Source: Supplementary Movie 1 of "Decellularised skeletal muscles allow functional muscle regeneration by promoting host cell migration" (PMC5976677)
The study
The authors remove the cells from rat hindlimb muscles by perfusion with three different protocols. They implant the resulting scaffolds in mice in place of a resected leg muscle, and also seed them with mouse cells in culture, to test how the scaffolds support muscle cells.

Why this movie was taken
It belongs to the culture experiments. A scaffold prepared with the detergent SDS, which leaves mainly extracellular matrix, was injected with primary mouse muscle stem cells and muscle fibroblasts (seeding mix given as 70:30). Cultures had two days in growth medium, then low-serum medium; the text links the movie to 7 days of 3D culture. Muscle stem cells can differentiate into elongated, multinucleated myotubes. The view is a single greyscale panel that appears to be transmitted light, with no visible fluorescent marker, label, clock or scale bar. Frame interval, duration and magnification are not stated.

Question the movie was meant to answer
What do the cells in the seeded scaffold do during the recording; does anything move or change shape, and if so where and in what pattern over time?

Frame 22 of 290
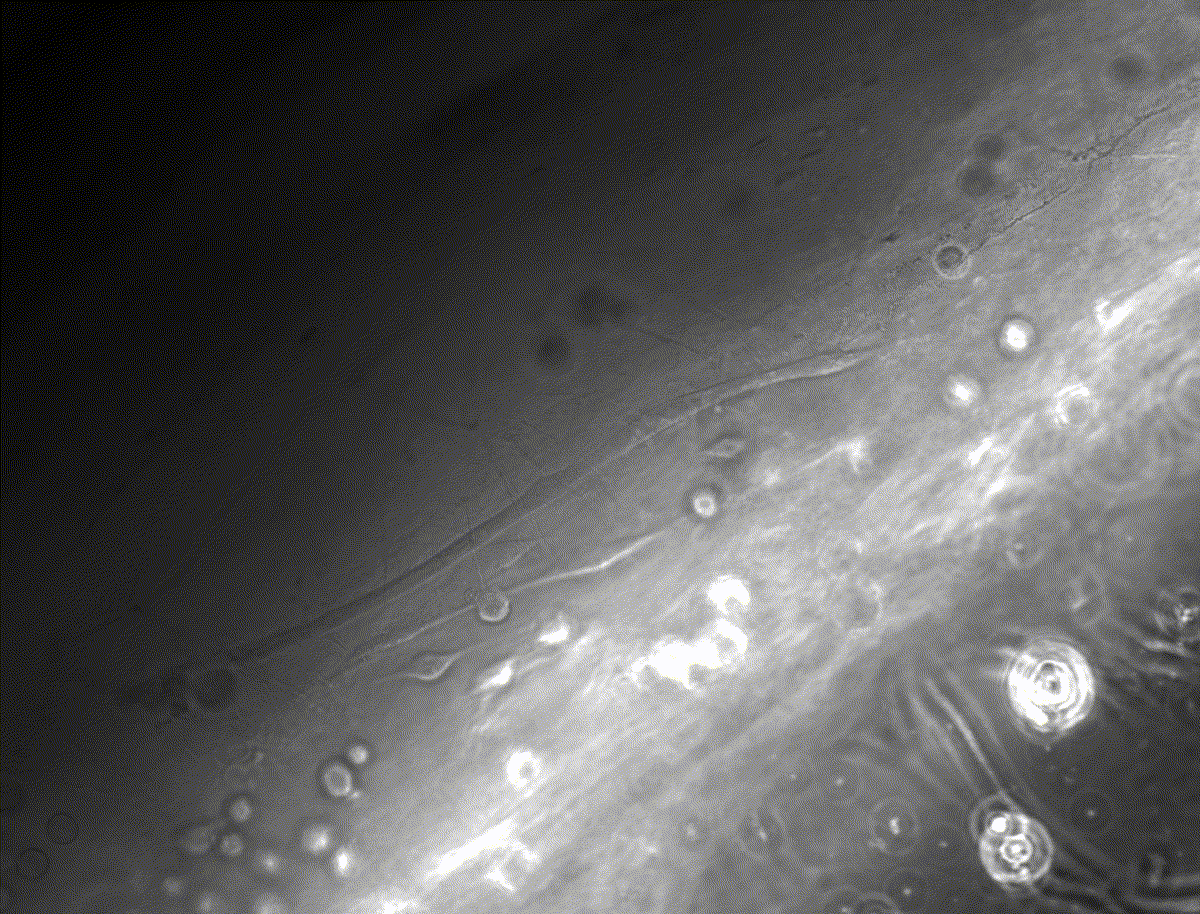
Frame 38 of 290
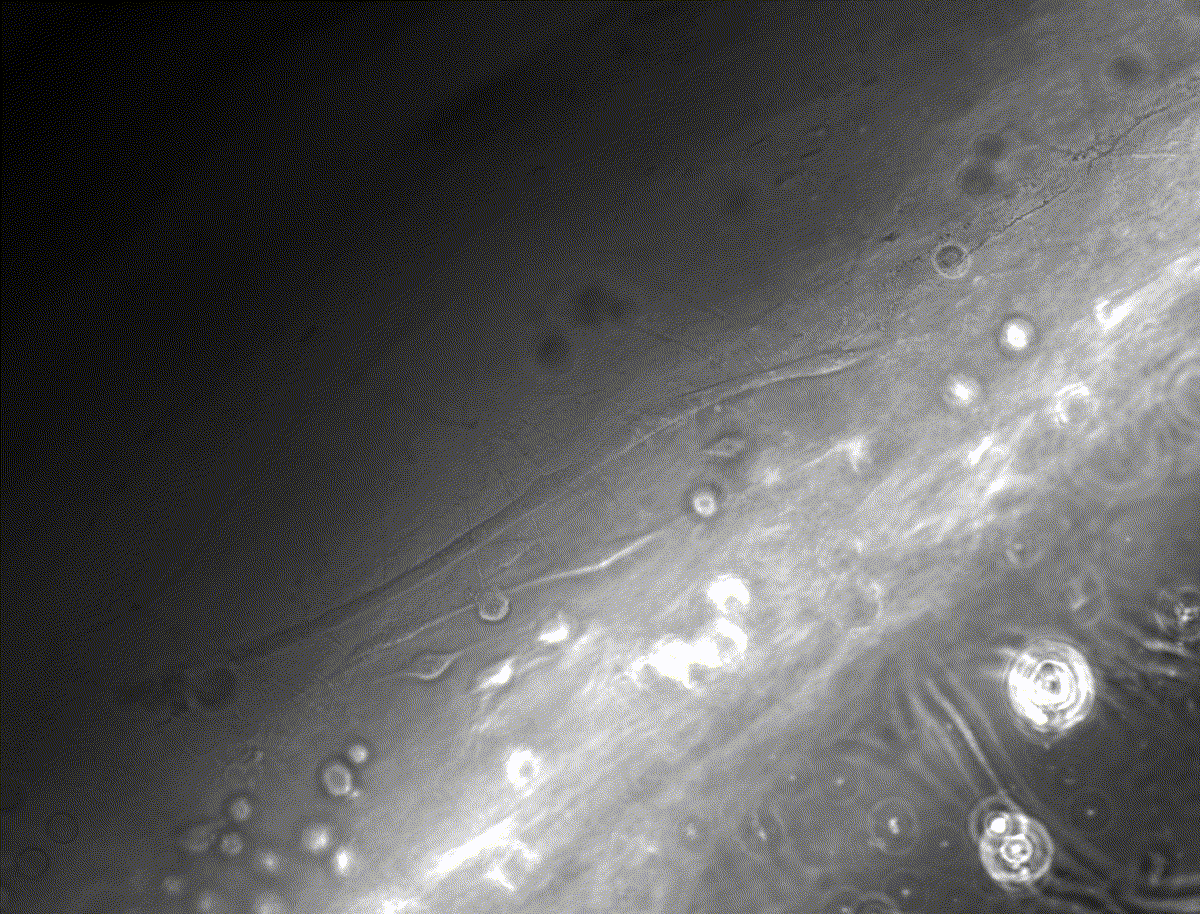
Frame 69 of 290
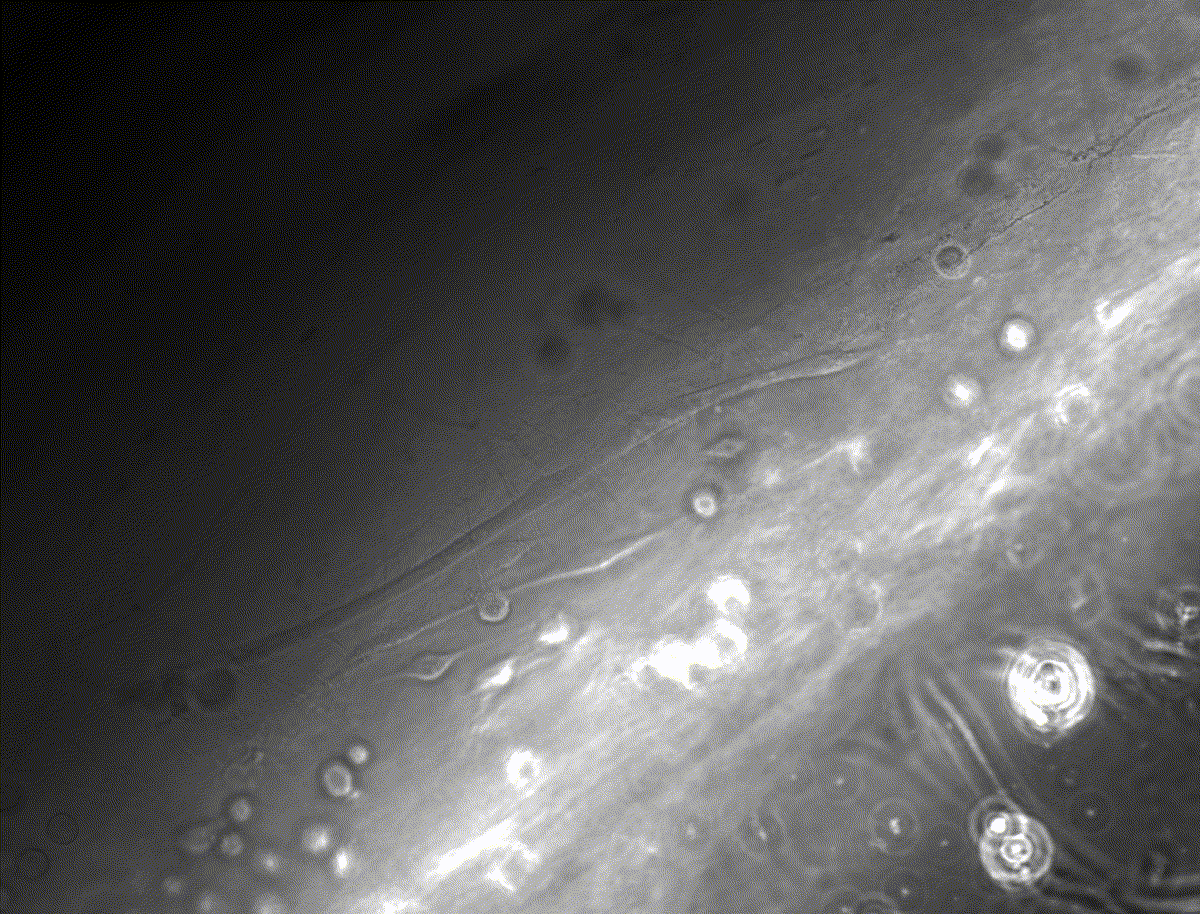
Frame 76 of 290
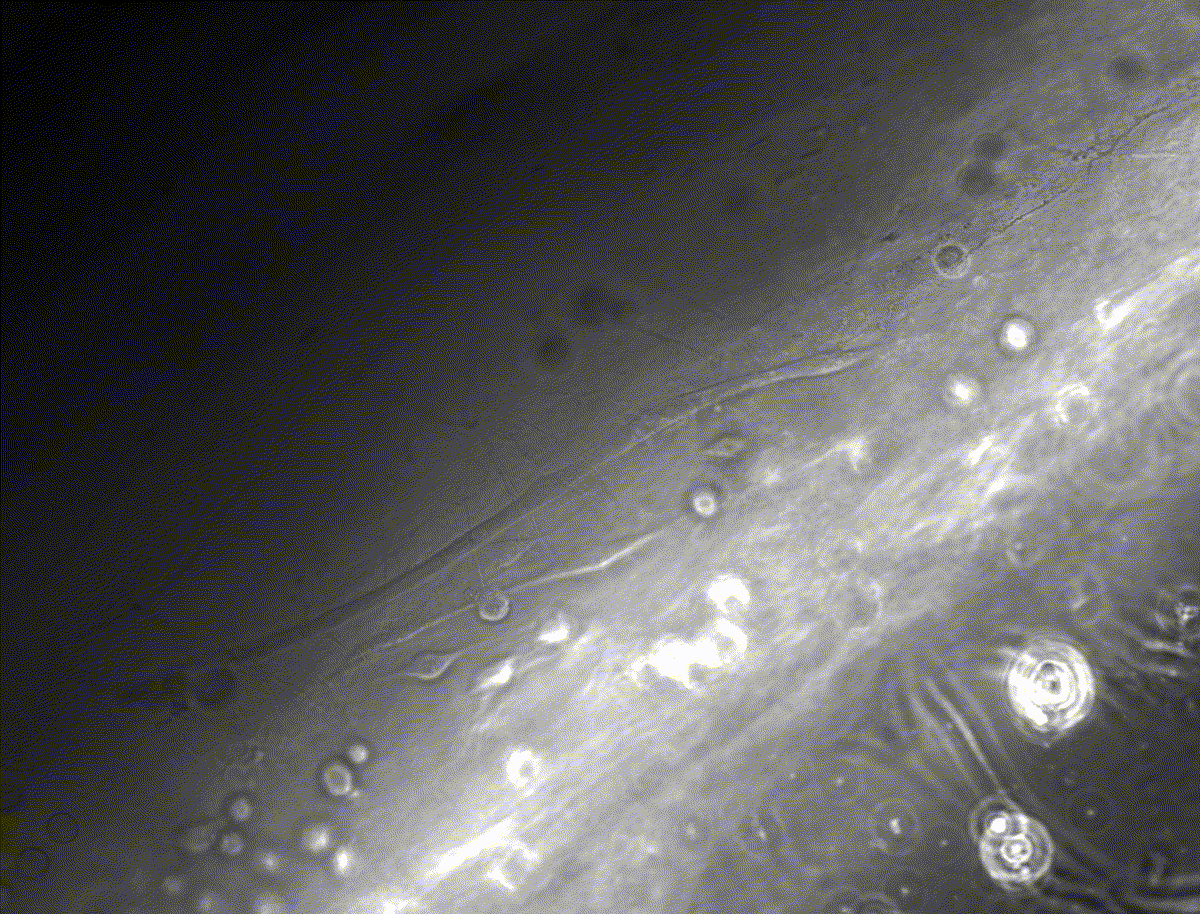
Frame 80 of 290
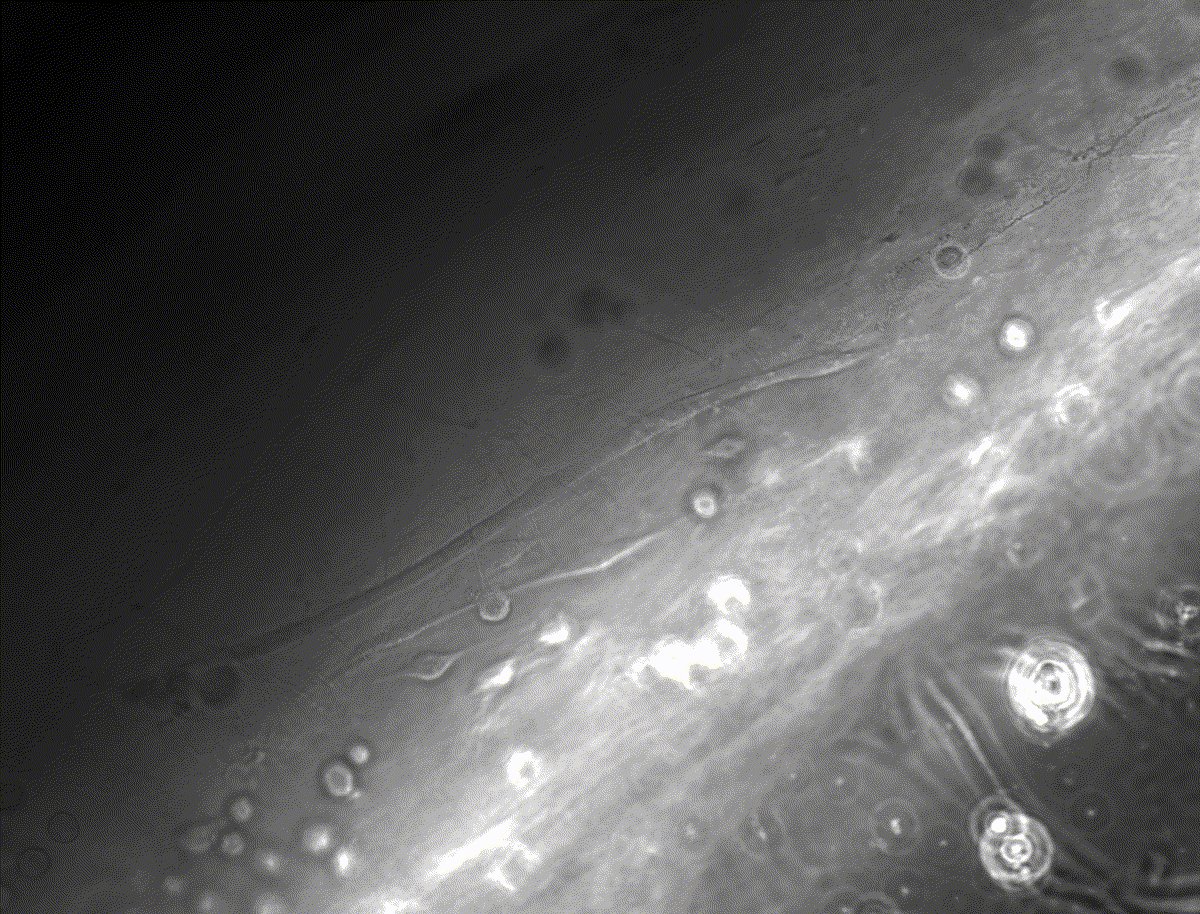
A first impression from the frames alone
One myotube on the nerve-free scaffold twitches about 48 times without visible fatigue. Seen and measured in the notes: both ends converge by about 0.6% of cell length, the curve straightens, and the cell recovers fully each time, with no lasting shortening. From established knowledge, this needs working contractile filaments and reversible activation. No nerve cells were seeded, so the trigger probably arises in the culture itself (inference). It shows that matrix left by SDS can carry functional muscle, beyond simple cell attachment.

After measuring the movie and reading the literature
A muscle cell twitches steadily on stripped matrix
In the one film available, one long cell on a muscle scaffold stripped of its own cells and reseeded twitches about 50 times without measurable weakening and tugs the surrounding matrix, which is the spontaneous twitching the authors themselves reported.

The claim rests on one cell in one movie. The tests that would establish mechanism (unseeded or fixed scaffold, myosin inhibitor, nerve or calcium block, staining of this cell) cannot be run here, so only the movement is shown.

A long, thin cell lies along the grain of an SDS-stripped scaffold, and it twitches. The file is coarsely dithered, so I smoothed it and followed displacement by region. The ends approach each other by a median of 4.55 px out of 716 px, 0.64%, while the shallow S-bend straightens. This happens 50 times in 290 frames; 47 events exceed 2 px, and the small ones may be caught part-way, since each event lasts one to three frames. 'About 48' and 'about 0.6%' are sound.

Two parts need narrowing. Twitches do not weaken measurably, but the confidence interval for change over the film (-12.5 to +29.5%) leaves room for a small decline, and the film's real duration is unknown. Recovery is nearly, not fully, complete: the resting ends creep together by 0.64 px, about one seventh of a twitch, more in strain than three scaffold pairs astride the cell. Ratcheting, scaffold compaction and drift cannot be separated.

The motion comes from this cell. Displacement is 1.6 px within 30 px of it and falls to 0.09 px at 300-400 px, with a rest-frame null near 0.04 px. Matrix moves inward beyond both ends and outward beside the middle. Bubble regions off the scaffold stay still. A separate whole-scaffold shift has a different, near-uniform pattern and is probably jitter, although its timing is borderline related to the twitches (p = 0.04). A second slender cell shortens in the same frames; passive dragging is simpler, but coupling is not excluded.

Working contractile filaments follow from established knowledge. No neurons were deliberately seeded, so activation within the culture is a likely but untested inference. 'Functional muscle' is wider than the evidence: one unlabelled cell contracts on this matrix.

The source paper already reports it: spontaneous twitching of myotubes in these scaffolds is stated in Results and in the movie's title, and stained sister scaffolds show muscle cells. Spontaneous contraction of cultured myotubes without deliberate innervation is well documented in rat primary cells and human stem-cell-derived myotubes. What remains is modest quantification of a known, ordinary event.

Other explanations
1. Passive motion of the long cell, pulled by an unseen contractor: the field peaks on this cell and decays away from it, and matrix moves inward from both ends; about 0.03.
2. Stage vibration or fluid movement as cause of the twitches: about 0.01. A separate near-uniform shift exists and is borderline related in time to the twitches (p = 0.04), but has a different spatial pattern. For that shift itself: jitter about 0.7, off-frame contraction about 0.3; its affine strain was not above null.
3. Dithering or compression artefact: coherent 4-5 px motion against 0.5 px rest deviation; below 0.01.
4. The second slender cell also contracts, coupled to the first: same frames (r = 0.98), shortening larger than one parallel matrix line (0.62 against 0.13 px), but passive dragging gives the same timing; about 0.25. This would alter 'one myotube', not the twitching itself.
5. Trigger from contaminating neurons: nothing in the film bears on it; about 0.03 from established knowledge of satellite-cell cultures.

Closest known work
Nearest: PMC5976677 (source, opened): same movie, same headline of spontaneous twitching. Left as new: only numbers (50 events, 0.64% shortening, irregular intervals, matrix displacement field, 0.09% resting creep) in one cell.
PMC5095645 (opened, passages): rat primary myotubes, in cultures that also hold fibroblasts, contract spontaneously with action potentials recorded over 10-14 days; same activity, different substrate, electrically recorded, often synchronised between myotubes (relevant to rival 4). No match for tetrodotoxin there.
PMC5760720 (opened, passages): human stem-cell-derived myotubes contract spontaneously in 2D and in 3D fibrin, with spontaneous calcium transients.
PMC9189389 (opened, passages): spontaneous self-contraction of human iPSC-derived myotubes under Matrigel.
PMC9311603 (opened, passages): C2C12 on decellularised muscle sheets; alignment and longer survival, no twitch measurement in the passages read.
PMC9038738 (opened, passages): decellularised diaphragm with human cells; no spontaneous twitch in the passages found.
PMC7519766 (opened, term search): no match for twitch, contraction or spontaneous.

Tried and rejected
Raw frame differencing (dominated by dither). Whole-scaffold jumps as a second contractile source: the regional averages first suggested a gradient, but the affine fit showed strain no larger than null scatter, and timing was only borderline related. Fatigue: none, with a confidence interval that still allows a decline of about 11-12%. Interval-amplitude relation: none (rho = -0.06, p = 0.70). Serial correlation of intervals: weak, -0.14, not tested for significance. One script stopped on an unsupported option and was redone. The supplement's images could not be shown.

